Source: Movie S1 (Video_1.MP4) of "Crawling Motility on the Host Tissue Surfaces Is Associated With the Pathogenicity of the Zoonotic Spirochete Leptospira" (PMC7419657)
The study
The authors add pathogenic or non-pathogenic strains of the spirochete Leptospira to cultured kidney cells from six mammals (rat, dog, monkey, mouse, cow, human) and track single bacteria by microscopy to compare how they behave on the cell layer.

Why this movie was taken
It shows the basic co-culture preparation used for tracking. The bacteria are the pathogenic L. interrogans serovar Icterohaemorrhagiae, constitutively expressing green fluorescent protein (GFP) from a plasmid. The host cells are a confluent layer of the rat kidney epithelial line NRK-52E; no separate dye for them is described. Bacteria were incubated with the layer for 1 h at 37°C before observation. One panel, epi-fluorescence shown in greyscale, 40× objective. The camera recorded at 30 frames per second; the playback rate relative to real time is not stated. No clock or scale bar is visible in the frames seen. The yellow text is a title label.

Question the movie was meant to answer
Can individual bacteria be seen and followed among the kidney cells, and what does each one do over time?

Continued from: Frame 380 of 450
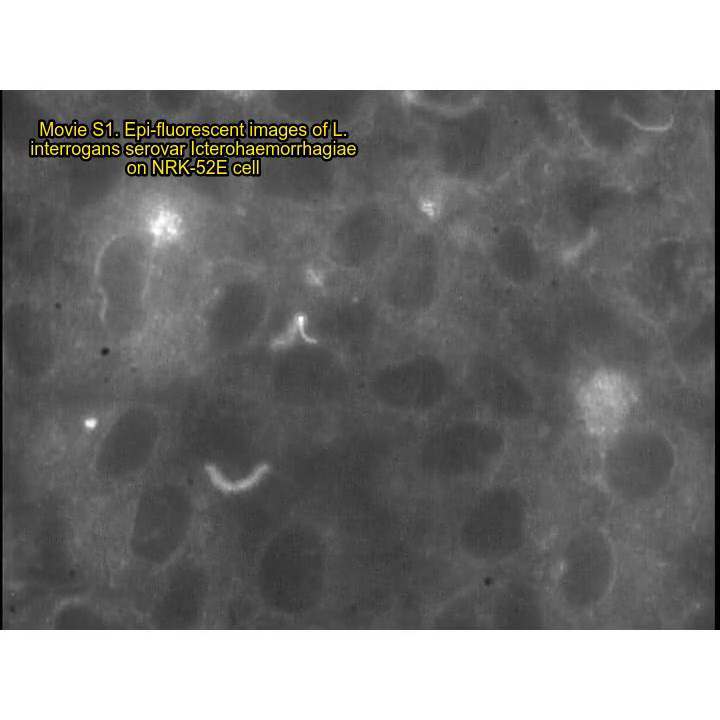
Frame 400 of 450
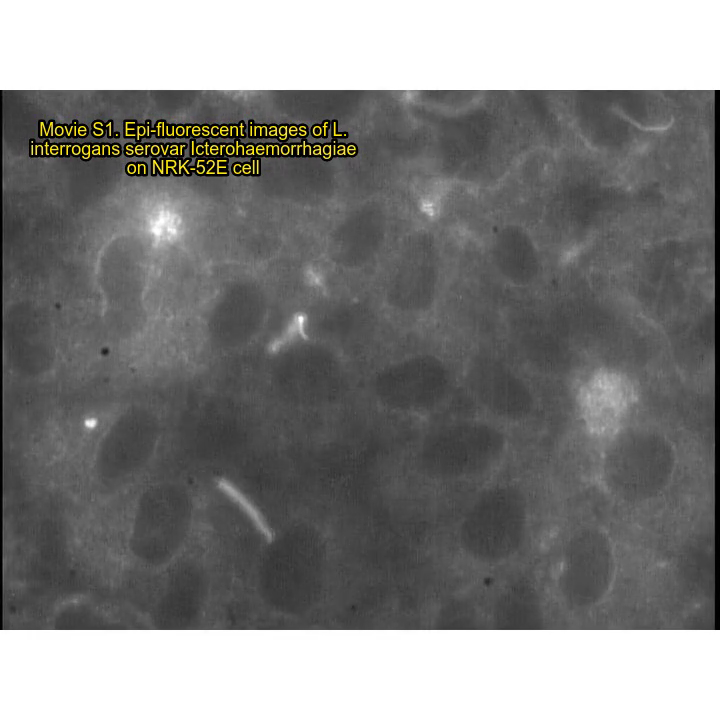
The sharply focused leptospire ends its arched retreat and sets a new course. It first slides on in the retreat direction by roughly a fifth of its length, drawing its trailing arm down toward the arch. That arm's tip then blurs and the arm swings abruptly from pointing up to pointing down, unbending the arch. The bacterium now reverses: the swung arm becomes the front, and the cell crawls along this heading as an almost straight rod, covering about 40% of its length and reaching the edge of a nucleus.

That sideways swing is not sliding through a fixed bend, so my idea of a locally imposed bend needs limiting: the arm was probably only weakly attached, or free, while contacts elsewhere held the body. Because the swing comes at the turn, in the end about to lead, a change in that end's flagellar rotation may both reverse the cell and re-aim it.

The curved leptospire keeps feeding slowly through its stationary hairpin. Its rear arm shortens, yet its front tip scarcely advances and the front section brightens, probably by coiling or tilting against adhesion or an obstacle. The anchored filament stays put; fading of distant filaments could be a change in tilt or depth.

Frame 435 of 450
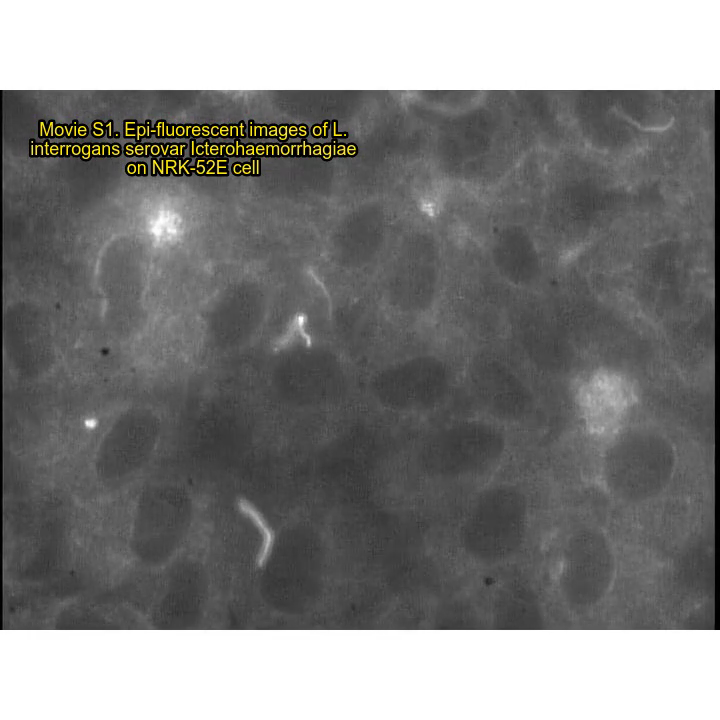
The sharply focused leptospire turns as it meets the nucleus. Its tip reaches the nuclear edge, bends aside and crawls along it while the body feeds through the turn, advancing by nearly half a body length before slipping back slightly and stalling. The bend forms where the tip first met the edge and stays there in both directions. Here the host contour or local adhesion probably steers both tip and trailing body, unlike the free swing just before.

The curved leptospire shows little travel at first, then backs through its hairpin. Its thin rear arm lengthens and turns wavy while the blurred front arm dims, and the bright apex holds. This suggests that motor reversal pulled the held front partly free, though the front could also have changed depth.

The filament above also changes from a compact patch to a long, thin curve. It is probably tilting flat or extending from one held end, with a focus shift possibly contributing, so my "firmly anchored" label was too strong.

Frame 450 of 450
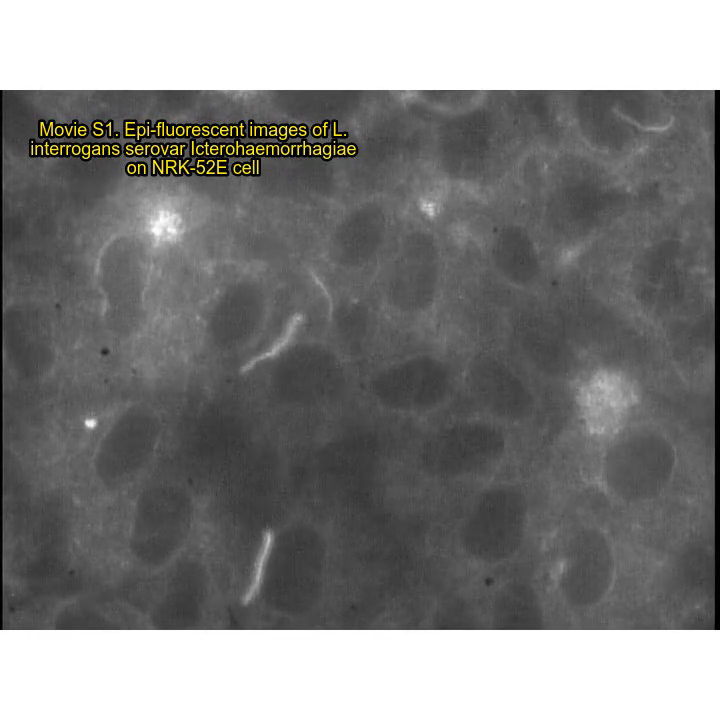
Both crawling leptospires finish by running forward and pulling straight through their bends. The sharply focused one pauses briefly, then slides steadily along the nuclear edge by about half a body length. Its bend stays where the tip first met the nucleus and vanishes as the tail passes, so local contour or adhesion probably imposed it.

The curved leptospire reverses again and feeds its thin rear arm through the stationary hairpin, while the front arm, held or obstructed earlier, lengthens by about half a body length between two nuclei and sharpens. The bright apex persists until the tail reaches it, then fades to a small hook. That supports body steeply angled along the line of sight there over a coiled end, and the front's hold was evidently temporary.

The filament above keeps its place. Single bacteria can therefore be followed here: two crawl, reverse and re-aim independently, while others barely travel. Whether any enter cells or junctions remains unresolved.

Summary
*Leptospira* has a periplasmic flagellum near each end. In other work, flagellar rotation rolls the cell cylinder while adhesive outer-membrane components grip the surface; spiral-end gyration adds thrust in swimming but does not directly drive crawling (PMC8837006). Here, among rat kidney epithelial cells, two GFP-expressing leptospires mostly slide lengthwise, consistent with crawling, though confined swimming is not excluded.

Until about frame 200, both shuttle over short tracks beside nuclei, reversing on separate schedules. The curved one then takes a new heading (178–222) and stalls beside a barely travelling filament (252–364). It folds through a hairpin (364–380), backs partly out, then pulls through by frame 450. The focused one leaves its nucleus (252–274), crawls over open cytoplasm, swings to a new course (380–400) and follows another nucleus (400–450). As it crosses the new ground its body blurs to nearly twice its former width, while the curved one and the host cells stay sharp until at least 364, so it probably changes height.

Despite many reversals, the focused one's centre ends about one body length from its start and the curved one's about two-thirds. Nuclei hold position, so flow or drift cannot explain this. Frames come in near-identical pairs, leaving about 225 distinct images, so the real duration is uncertain: about 7.5 s if each distinct image is one camera frame at 30 per second, 15 s if the file plays in real time at 30 per second.

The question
Partly answered. Individual bacteria can clearly be seen and followed: two remain identifiable throughout (frames 1, 128, 252, 364, 450). They crawl or slide, stall, reverse and re-aim independently. The filament above the curved one keeps its place but changes apparent shape (310–364, 435–450), so it is probably held, perhaps at one end. Distant dim filaments shift or flex, but changes in their tilt or depth make their motion uncertain.

The movie does not show which parts are attached, how the flagella rotate, or whether any bacterium lies above, beneath or inside a cell. Without a scale bar or stated playback rate, speeds cannot be given, and two bacteria cannot represent the strain.

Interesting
1. Bends often stay fixed on the layer while bodies slide through and straighten (76, 178, 327, 435–450), and the focused bacterium blurs at a fixed place along its track (264–327). Host relief or adhesive patches could guide crawling. I am fairly confident the bends are imposed locally, but unsure by what; the abrupt swing at 386–388 shows that an end can also move free of them. Test: image membrane topography and junctions alongside bacteria, and compare flat surfaces coated with patterned ligands.

2. Some reversals come with a new heading (222, 252, 380–400). Reversal could release a flexible end and let it explore, turning shuttling into spread; similar trial and error is proposed for leptospires entering gel (PMC7434897). Confidence is moderate, with only a few events. Test: track many bacteria and compare turning angles after reversals and after uninterrupted runs, including mutants with altered reversal.

3. The curved bacterium's front stalls at one spot, which becomes a bright hairpin apex (252–450). It may have met a strong adhesive site, a cell border or a change in depth; entry is only speculation. Test: three-dimensional imaging with labelled membranes and junctions, plus outside-only antibody staining of bacteria.

